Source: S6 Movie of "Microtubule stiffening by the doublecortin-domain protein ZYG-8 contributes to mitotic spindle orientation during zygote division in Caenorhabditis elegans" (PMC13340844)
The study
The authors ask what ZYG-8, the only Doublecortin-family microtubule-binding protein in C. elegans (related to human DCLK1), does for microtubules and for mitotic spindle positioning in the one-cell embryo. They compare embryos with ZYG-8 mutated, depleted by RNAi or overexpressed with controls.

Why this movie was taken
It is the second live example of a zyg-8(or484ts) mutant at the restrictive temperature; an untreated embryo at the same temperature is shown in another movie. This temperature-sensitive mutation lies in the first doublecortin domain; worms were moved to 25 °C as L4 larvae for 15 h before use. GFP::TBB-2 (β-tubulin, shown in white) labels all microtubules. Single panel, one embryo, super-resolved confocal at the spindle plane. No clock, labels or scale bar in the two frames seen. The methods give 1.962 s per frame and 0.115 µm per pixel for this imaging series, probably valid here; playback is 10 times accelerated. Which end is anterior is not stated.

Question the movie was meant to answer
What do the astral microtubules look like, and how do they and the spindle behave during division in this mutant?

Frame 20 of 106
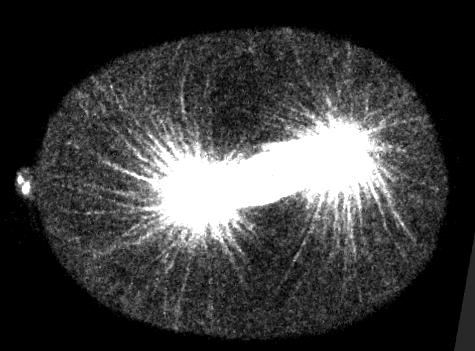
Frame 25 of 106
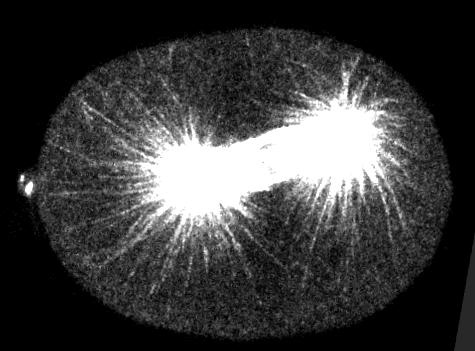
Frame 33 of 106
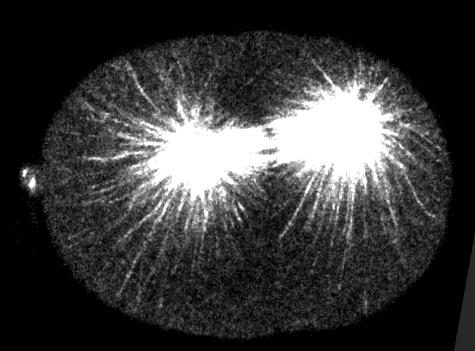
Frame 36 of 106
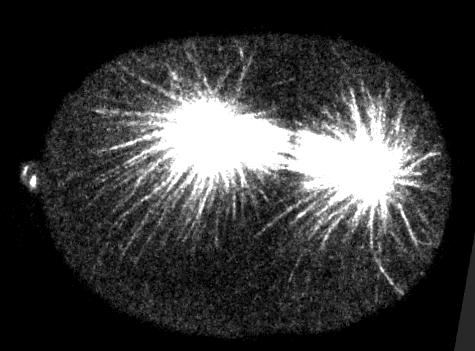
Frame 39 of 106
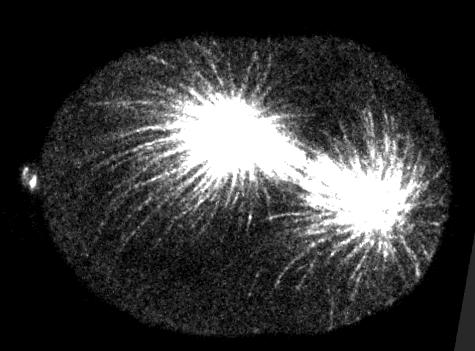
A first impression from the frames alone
Microtubules are straight in metaphase and bend only after the spindle starts to swing. Until about frame 15 most astral filaments are straight and radial. From about frame 33 both asters show arcs, hooks and waves, and these remain in frames 85-97 when rotation is slow. Bending is therefore not a constant feature of the mutant asters. Either anaphase force reveals a softness that was always there, or microtubule properties change at anaphase. Persistence into the slow phase argues against drag from fast rotation as the only cause.

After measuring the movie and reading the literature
Mutant microtubules bend mid-division, then stay bent
In two of two live worm embryos with a faulty ZYG-8 protein, the microtubules radiating from the spindle poles were at first as straight as in control embryos, became more curved when the spindle began its large swings, and stayed more curved after the swinging had slowed.

Two tests that the interpretation needs could not be run: filament shape with rocking abolished, and a second live mutant in metaphase. One published measurement goes against part of the claim: in fixed embryos, mutant filaments are already 33% more curved than untreated ones in metaphase, and 42% in anaphase.

What is seen: in 2 of 2 live mutants, astral microtubules start no more bent than in controls and end clearly more bent. In S6, 12-13% of traced filaments are appreciably curved in frames 1-16, 16-17% in frames 17-32, 20% during the fastest swing (33-40) and 30% just after it. The share is still 28-33% in frames 81-104, when the poles hardly move. S5 goes from 12% to 35% and then holds 25-38%. The three comparison movies rise less, to at most 22-24%, which touches the lowest late mutant bins. The zyg-8(RNAi) embryo is indistinguishable from its control.

How far to trust it: straight synthetic asters give 0% false curvature with early-like noise and 9% with late-like noise, so in the worst case about half of the S6 rise is technical. That test was noisier than the movie, and S5 bends at better signal. S6 frames 55-78 are out of focus and are not needed.

Fast motion alone does not explain it. After frame 40 of S6 the curved share is 28-29% in every speed bin, and early S5 filaments are straight at moderate speed (10%, n=83). Lag is real during rocking (rho about -0.45) and disappears in the slow phase. One control does bend more in its fastest bin (S9, 26%), so speed has some effect. A microtubule reaches the cortex in about 20 s (established), so bends during the final 47 s are probably new (inference).

Cause is untested. S5 begins with an anaphase-length spindle (17.6 um) and is initially straight, so the first large swing fits better than anaphase onset. Wild-type buckling is likewise reported only while the spindle oscillates (PMC5071606). I favour flexible filaments loaded in anaphase (about 55%), ahead of a cell-cycle change (20%), aster geometry (12%) and technical causes (10%).

The source paper already says mutant microtubules are highly bent during exaggerated oscillations (Fig 5) and that rigidity matters most under strong pulling. What remains is a live time course, a plateau after rocking and its independence from pole speed, in two embryos: a modest extension. The live-fixed mismatch in metaphase may reflect fixation, embryo variation or bends too small for my metric.

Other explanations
1. A change of filament properties with cell-cycle time (about 20%). For: speed-independent persistence in 2 of 2 mutants; modest rise in controls (S8, S9: 0.10-0.12 early to 0.16-0.20 late). Against: S5 frames 1-8 (17.6 um pole distance) and S6 frames 17-32 are in anaphase yet near control values; fixed mutants are already more curved in metaphase.
2. Drag from fast rotation alone (about 3%). For: lag correlation during rocking, S9 fastest bin 0.26. Against: speed-independence and lost correlation in the slow phase.
3. Geometry of displaced asters, furrow ingression or late cytoplasmic flow (about 12%). For: posterior asters of S7 and S8 also rise late (0.31, 0.27). Against: in S6 frames 97-104 the tilt is 7-9 deg and f is 0.33.
4. Focus, bleaching, plane choice or tracing noise as the main cause (about 10%). For: 0.09 late noise floor, focus gaps. Against: similar trace z early and late, visible bent bundles, S5 at higher z, controls at similar z without the plateau.
5. Metaphase filaments are in fact already bent and my metric or this embryo misses it (an open question that can hold alongside the others). For: Fig 6C, E, G. Against: S6 frames 1-16, 1 embryo.

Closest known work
PMC5071606 (opened), the nearest: states that astral buckling in the one-cell worm embryo has only been observed during anaphase when the spindle oscillates, perhaps driven by cortical dynein, and not in the quiescent metaphase phase. Same: the phase contrast and force explanation. Left as new: the mutant time course, the plateau after rocking, and its independence from pole speed, in 2 embryos.
PMC13340844 (source, opened): same mutant and movies, bending in anaphase, softness model; reports raised metaphase curvature in fixed embryos.
PMC11398696 (not opened; abstract opening): ZYG-8 in oocyte spindles.
PMC10911390 and PMC7759381 (not opened): aster mechanics in fly explants and frog extract.

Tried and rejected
First pole tracker drifted into the saturated spindle and was replaced. A skeleton tracer found too few, mostly straight filaments and was replaced. A parallel run gave no output and was redone serially. Signed bend of each filament showed almost no correlation with pole velocity (|rho| at most 0.13); only tip deviation carries the lag signal, and it does so in controls too, more weakly. No handed whole-aster swirl. An earlier statement that noise explains at most a third was too generous: the worst case is about half of the rise.

